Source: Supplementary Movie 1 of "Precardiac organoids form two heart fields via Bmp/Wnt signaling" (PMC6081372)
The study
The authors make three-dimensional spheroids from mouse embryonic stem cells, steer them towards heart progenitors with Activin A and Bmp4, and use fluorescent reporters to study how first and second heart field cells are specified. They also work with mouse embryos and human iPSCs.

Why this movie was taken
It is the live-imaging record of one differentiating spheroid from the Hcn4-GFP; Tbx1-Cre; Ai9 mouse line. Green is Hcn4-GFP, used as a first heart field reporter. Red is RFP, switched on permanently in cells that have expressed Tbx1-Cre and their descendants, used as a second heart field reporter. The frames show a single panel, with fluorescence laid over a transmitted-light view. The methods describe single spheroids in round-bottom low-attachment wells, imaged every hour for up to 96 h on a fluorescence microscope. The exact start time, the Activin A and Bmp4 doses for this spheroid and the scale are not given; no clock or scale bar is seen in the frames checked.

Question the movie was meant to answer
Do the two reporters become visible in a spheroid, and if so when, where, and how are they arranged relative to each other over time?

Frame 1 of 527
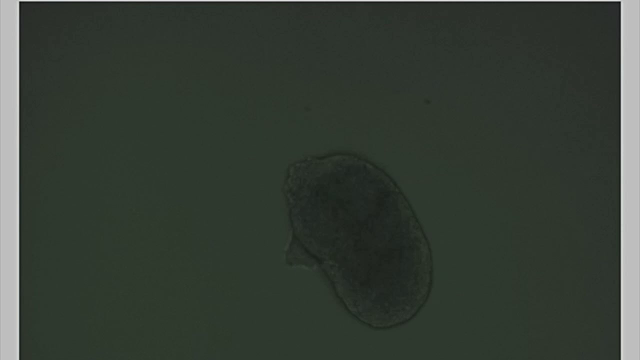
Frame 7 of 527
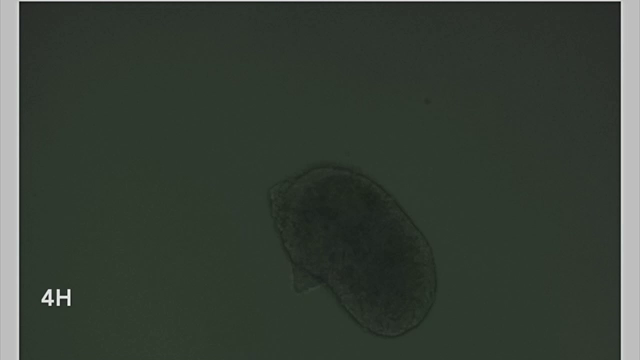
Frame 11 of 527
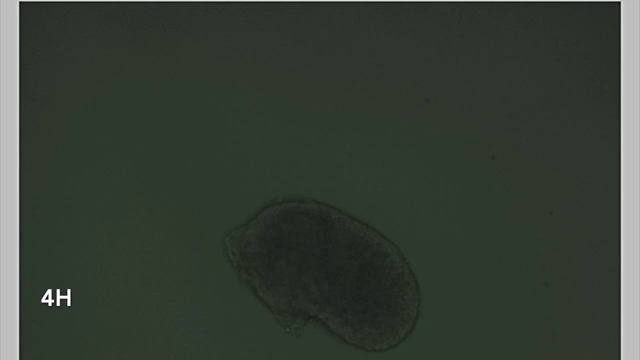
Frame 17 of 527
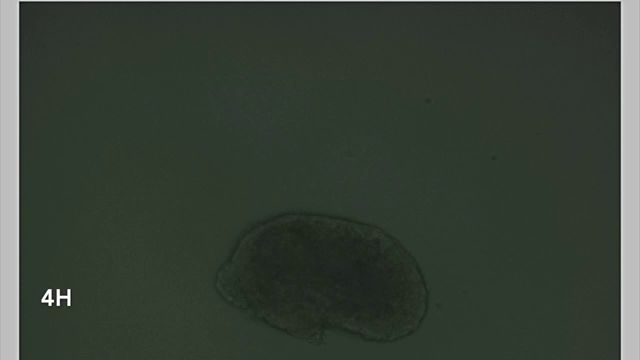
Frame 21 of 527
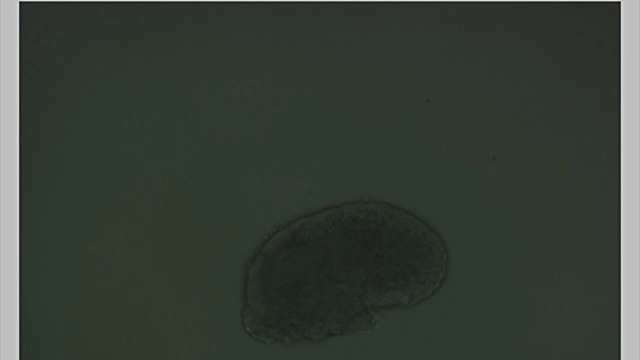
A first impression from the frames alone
Shape asymmetry precedes, and coincides with the site of, Tbx1-Cre lineage reporter onset. Seen: before any reporter is detectable, the body already has a smooth end and a rougher end, then lengthens and bends. RFP first becomes suspect at the 16 h label and clear at about 20 h, only in the smooth lobe; the equally dense rough lobe stays dark. Inference: the aggregate may have broken symmetry before the reporter reported it, as elongating embryonic stem cell aggregates (gastruloids) can do under uniform medium. Second-field bias could then follow an earlier tissue polarity. An asymmetric starting aggregate, or fusion of two unequal aggregates, is an equally plausible origin. Reporter lag means the fate bias could also precede the shape.

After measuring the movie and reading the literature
Organoid already oval before heart-field colour appears
In the one mouse stem-cell heart organoid filmed, the tissue was already oval and notched when filming began on day 4, and the red second-heart-field label later appeared at its slightly smoother end, but one organoid cannot show that shape predicts or guides fate.

What cannot be tested comes first. There is one spheroid, no film before 96 h, no axis marker and no round-start control, so whether shape predicts or guides fate is untested.

What is seen is modest. In 1 of 1 spheroid the body is oval from the first frame, with a flap and a shallow notch. It turns slowly, grows and bends. Red Tbx1-Cre lineage label then appears at one pole and fades to zero about halfway along. No step turns the axis by more than 29 degrees, so that pole can be traced back.

The first reader's wording was too strong. Before RFP, length and width grow together and the aspect ratio stays near 1.6. The future red end has the smoother outline in 11 of 13 early steps, and in 9-12 of 13 under other settings, but the difference is a fraction of a pixel. Its rim texture is higher, not lower, in 8 of 8 steps 0-7, and the two ends begin nearly equally wide. Clear roughness and shedding at the other end appear at about step 13. RFP is secure only from step 18, just where the display scaling changes, with unstable hints at steps 14-17.

The paper's own bulk qPCR helps with order. Brachyury and Mesp1 peak at about day 3.5, before filming; Tbx1 is low at day 4.5 and peaks at day 5. The day-4 oval therefore probably precedes the main Tbx1 rise. The later bend and roughness, at about 109-112 h, fall near that rise and could follow it. This is order in bulk, not cause: early local Tbx1 cannot be excluded.

The oval itself has ordinary sources. Spheroids were formed and induced in bulk before single ones were imaged, so uneven growth or fusion is possible, though neither is filmed. With two poles and one spheroid, a match by chance is about even.

Fig. 1f already pictures the oval at 96 h and the red lobe at 120 h; the text read does not discuss shape. Mouse ESC aggregates are known to break symmetry in uniform medium (PMC4302915), and in gastruloids Tbx1 domains are seen after symmetry breaking (PMC11585638). What remains new is a single live example in another protocol.

Verdict: a real order of events in one spheroid, a weak early shape difference, and no test of cause. Many spheroids filmed from aggregation, with the poles scored blind to colour, would decide it.

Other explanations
1. Gastruloid-like axis that predicts the RFP pole. FOR: mouse ESC aggregates polarise in uniform medium (PMC4302915); Tbx1 domains follow symmetry breaking in gastruloids (PMC11585638); Brachyury wave before the film. AGAINST: no aspect-ratio rise before RFP, near-equal ends, no marker of an axis. About 0.12; a special case of the shared earlier cause.
2. Fusion of unequal aggregates. FOR: notch, flap, bulk culture. AGAINST: no seam clear at frame 1; fusion never seen. About 0.2; also within the shared earlier cause.
3. Fate first, shape second. FOR: strong roughness and shedding arise at steps 13-16, near RFP onset and the bulk Tbx1 rise; authors admit a possible RFP delay. AGAINST: the oval is already there at day 4 when bulk Tbx1 is low. About 0.25 for the later bend and roughness, near 0.05 for the oval.
4. Chance. With two poles and one spheroid a match has about even odds. Cannot be excluded.
5. Display artefact. Rejected for location (steady rise after the scaling change, 6 of 6 steps 18-23); partly right for onset time.
These probabilities overlap and do not sum to 1.

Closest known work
Nearest: PMC11585638 (opened). Mouse gastruloids are spherical at day 4 with a little Tbx1; at day 5, after symmetry breaking, Tbx1/Isl1 form a domain separate from Mesp1, and Mef2c-AHF-Cre/tdTomato marks the anterior domain. Same: body asymmetry before or with a regional second-field label. Differs: Chiron protocol, replicated, fixed samples and axis markers. Left as new: only a live record of one Activin/Bmp4 spheroid with the oval seen before Tbx1-Cre RFP, already pictured in Fig. 1f.
PMC4302915 (opened): ESC aggregates become ovoid or elongated and polarise Brachyury/Sox17; no heart-field reporter.
PMC5702072, PMC4692741, PMC11607688 (not opened; search abstracts): polarity in gastruloids without localised cues.
PMC6081372: source paper, opened.

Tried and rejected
Cutting the body at the notch failed before step 14 and swapped the labels; areas from it are not used. The cruder red index suggested onset at steps 8-12, which local background subtraction did not support. Geodesic pole picking wandered at some steps, so the outline test was repeated with principal-axis poles. The late red patches seen by eye did not pass the threshold test, but that test was not shown to detect so faint a signal. A keyword search of the paper missed a phrase known to be in it, so the text was read directly.

